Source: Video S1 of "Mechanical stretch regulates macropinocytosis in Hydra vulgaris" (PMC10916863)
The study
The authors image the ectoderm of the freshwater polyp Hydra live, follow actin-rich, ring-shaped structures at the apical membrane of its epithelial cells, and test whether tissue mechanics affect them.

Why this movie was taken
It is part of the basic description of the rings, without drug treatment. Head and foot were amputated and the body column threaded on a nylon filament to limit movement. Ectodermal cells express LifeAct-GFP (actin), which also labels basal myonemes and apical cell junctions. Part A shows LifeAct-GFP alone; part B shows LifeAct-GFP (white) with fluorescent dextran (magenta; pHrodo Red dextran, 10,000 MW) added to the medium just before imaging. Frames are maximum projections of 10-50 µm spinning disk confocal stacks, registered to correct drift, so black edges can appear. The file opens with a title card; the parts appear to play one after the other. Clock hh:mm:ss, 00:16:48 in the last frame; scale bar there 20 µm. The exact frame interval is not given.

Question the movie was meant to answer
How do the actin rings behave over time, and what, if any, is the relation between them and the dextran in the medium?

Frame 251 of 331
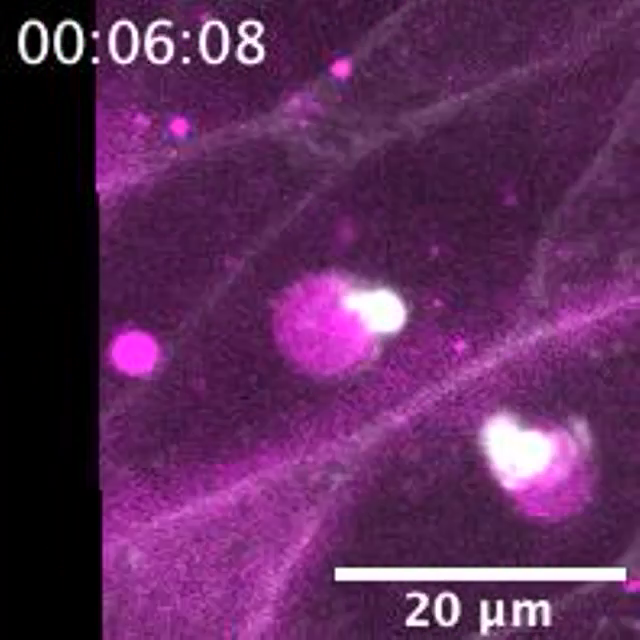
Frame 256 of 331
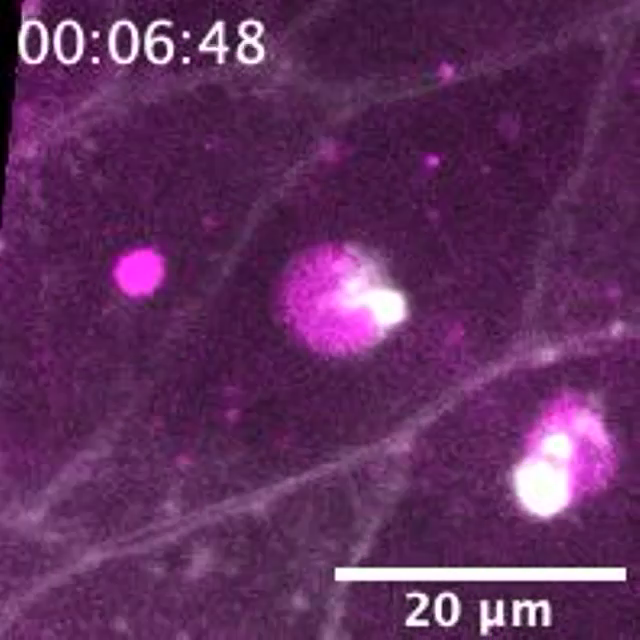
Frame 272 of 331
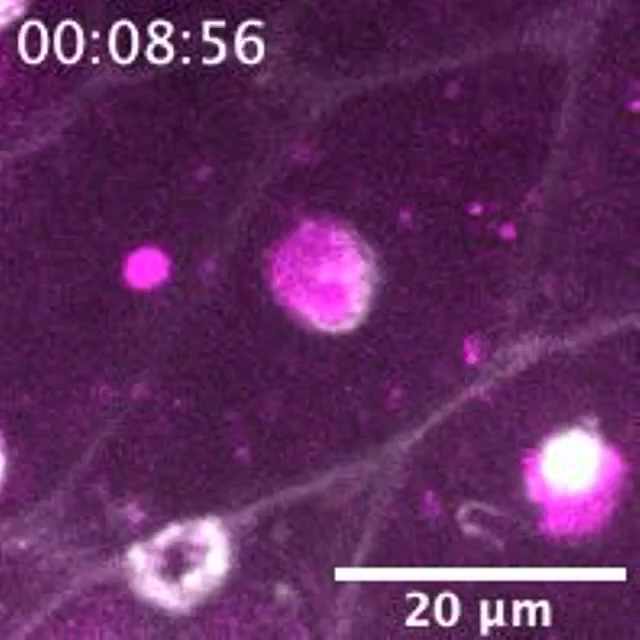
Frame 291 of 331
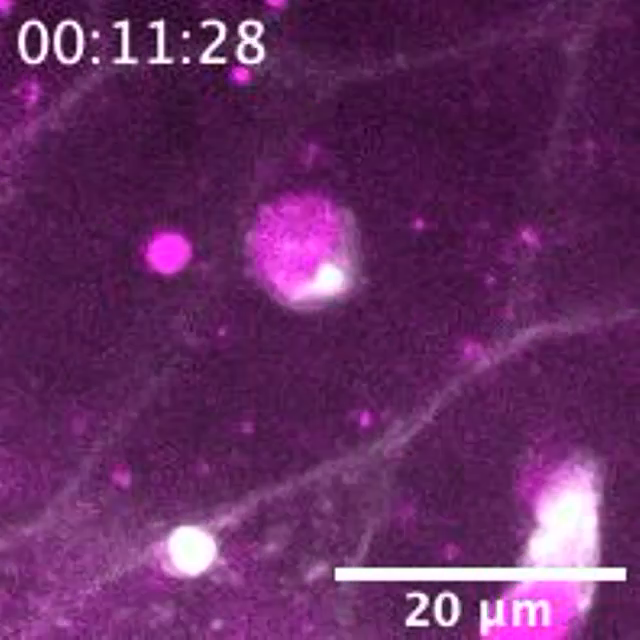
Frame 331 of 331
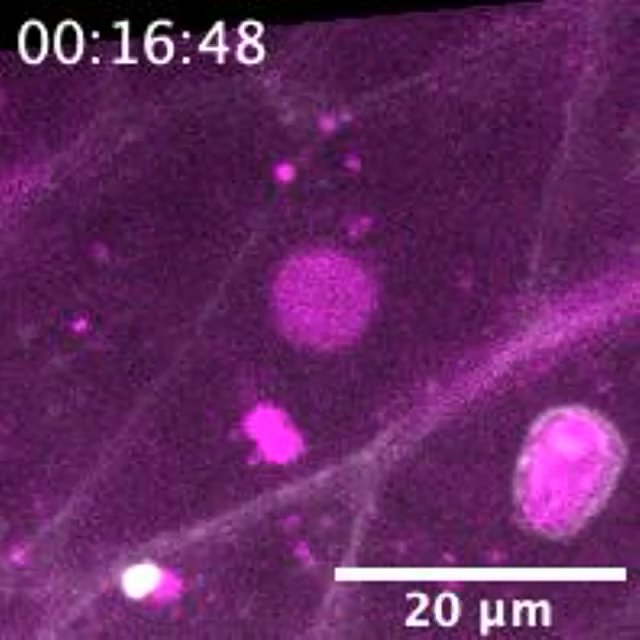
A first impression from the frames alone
Vesicles come out of the actin squeeze rounder and dimmer, and the central one swells: possible reopening and partial release. The frames show the neighbour's dextran bright at 9:12-10:24, squeezed out of the coated part at 11:28, then a dim, broad sphere by 12:56. The central vesicle is bright and angular at 12:56-14:16, then a dim sphere at 15:28 that widens from about 6 to 7 µm by 16:48. From established knowledge, actomyosin coats on large secretory vesicles form after fusion with the apical membrane and expel the contents, and a vesicle of dilute pond water would be expected to lose water to the cytoplasm rather than swell. By inference, some recoating could mark fusion back to the surface, with partial expulsion and refilling by dim medium. Re-rounding, neutralisation, solute pumping or fusion with empty vesicles could give the same look.

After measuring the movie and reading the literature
One fluid vesicle rebounds after shedding its actin
In Hydra skin, one of two dye-filled vesicles that lost an actin coat then swelled while its dye dimmed in proportion, which fits dilution of kept contents better than emptying outside, but the second vesicle dimmed without clearly swelling and the cause was not tested.

The deciding tests (raw z-stacks, a pH-insensitive dye, a second dye added after closure) cannot be run on this file, so the mechanism below is inference.

Hydra's outer cells swallow droplets of medium through actin cups. The reader saw two dextran-filled vesicles leave a later actin coat rounder and dimmer, with the central one widening, and asked whether they had reopened and partly emptied.

The appearance is real: dimming in 2 of 2 vesicles, clear widening in 1 of 2. At 14:48-15:04 the central droplet slides out of its actin shell and the shell fades behind it. The shell holds no dextran signal, which also shows that actin fluorescence does not contaminate the dextran measure. Over the next 104 s dextran brightness falls 31% and projected area rises 37%, about 5.9 to 6.9 um in diameter. Brightness under the coat cannot be compared because the display is clipped.

For this one vesicle, estimated contents are kept: 51.6 to 56.9 if it is a sphere, or a 6% fall on a flat-projection estimate. Brightness and area change smoothly and reciprocally (r=-0.99), without a step. Bleaching is unlikely, since the vesicle was steady for minutes before. A reference vesicle grew 11%, so part of the widening may be non-specific.

The neighbour counts against a general rule. Two unequal lobes merge, and brightness falls about 30% with no area gain, so apparent content falls 32%. Depth rounding, mixing, pH change or release could each contribute. Later it is coated again and its dextran brightens (1 event). Its dextran area shrinks, but clipped pixels drop out of that area and the whole outline grows, so shrinkage is not shown.

My reading, about 0.45 for the central vesicle only, is a closed droplet that was compressed, escaped its coat, and took water back. A vesicle compressed below its resting volume could do so. Flattening in depth without volume change is close behind (0.25), because the slope, -1.23, excludes the ideal dilution value of -1.5. Reopening (0.15) is not excluded: final brightness resembles medium in an open cup, and losses during the coated phase cannot be measured.

The paper says that filled vacuoles persist and accumulate, and Figure 1E skips this interval. The nearest paper I opened already describes macropinosomes squeezed through a gap in their actin coat and then rounding (PMC8590015). Repeated actin cages on phagosomes and shrinkage that concentrates dextran are known too. What remains is dilution-like swelling after coat escape, in one vesicle of one processed movie, which is a modest lead.

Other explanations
(1) Reopening with partial release and refill (reader's idea): about 0.15 central, 0.2 neighbour. For: final levels (asymptotes 77 and 71) resemble the open cup (76-79 at frame 220); neighbour loses 32% of apparent content; coated versus uncoated outlines allow up to ~40% central loss during the coat phase, though the coated outline includes the coat. Against: adding medium of D~78 to the shrunken central vesicle predicts D~100, not 81 (inference); no burst, step or opening is seen. Exchange through an open pore is not excluded. 
(2) Flattening or rounding in depth with poor optical sectioning, no volume change: about 0.25. For: slope lies between -1 and -1.5; D*A falls only 6%. 
(3) Neutralisation of the pHrodo lumen: about 0.1 central, 0.2 neighbour. Explains dimming, not the reciprocal widening. 
(4) Mixing or fusion with a dimmer vesicle: about 0.04 central, 0.15 neighbour, whose unequal lobes merge. 
(5) Overlay, clipping, scaling or bleaching: explains brightness under the coat, not the change after frame 318, when clipping is <=5%; scaling may add part of the area gain. About 0.01.

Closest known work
Nearest, opened: PMC8590015 (Phafin2, Nat Commun 2021). Same: new macropinosomes are actin-coated, squeezed, pushed through gaps in the coat and become round; in knockouts they collapse and likely re-fuse with the plasma membrane. Left as new: dye dimming with widening after escape (1 vesicle), and a later second coat, in a living animal epithelium. 
PMC9203271 (opened): macrophage macropinosomes shrink to ~20% volume while dextran concentrates ~50% by ion efflux; same readout, opposite direction, slower, no actin link in passages read. 
PMC2920849 (opened): repeated actin cages on phagosomes; true expulsion gives sudden complete dextran loss, unlike here; cites Yam & Theriot 2004 and Liebl & Griffiths 2009 (not opened). 
PMC6700138 (abstract only): actin coat compression expels surfactant from fused vesicles. 
PMC5450189 (abstract only): postlysosome neutralisation, WASH and dextran exocytosis. 
PMC5576072 (abstract only): Lifeact-GFP Hydra.

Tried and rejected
Brightness under the coat as a measure: rejected, 45-58% clipping. GFP leakage: excluded by the empty coat. Bleaching: unlikely. Registration magnification: coarse search 0.96-1.02, but the left vesicle grew 11%. Finer scale fit gave no output. Neighbour before frame 293 lies under the scale bar and label; later values use in-filled pixels there. Neighbour dimming slope is uninformative (r=0.07). Neighbour re-coating is not proof of shrinkage: clipped pixels leave the dextran area and the whole outline grows. Other movies hold no dextran.

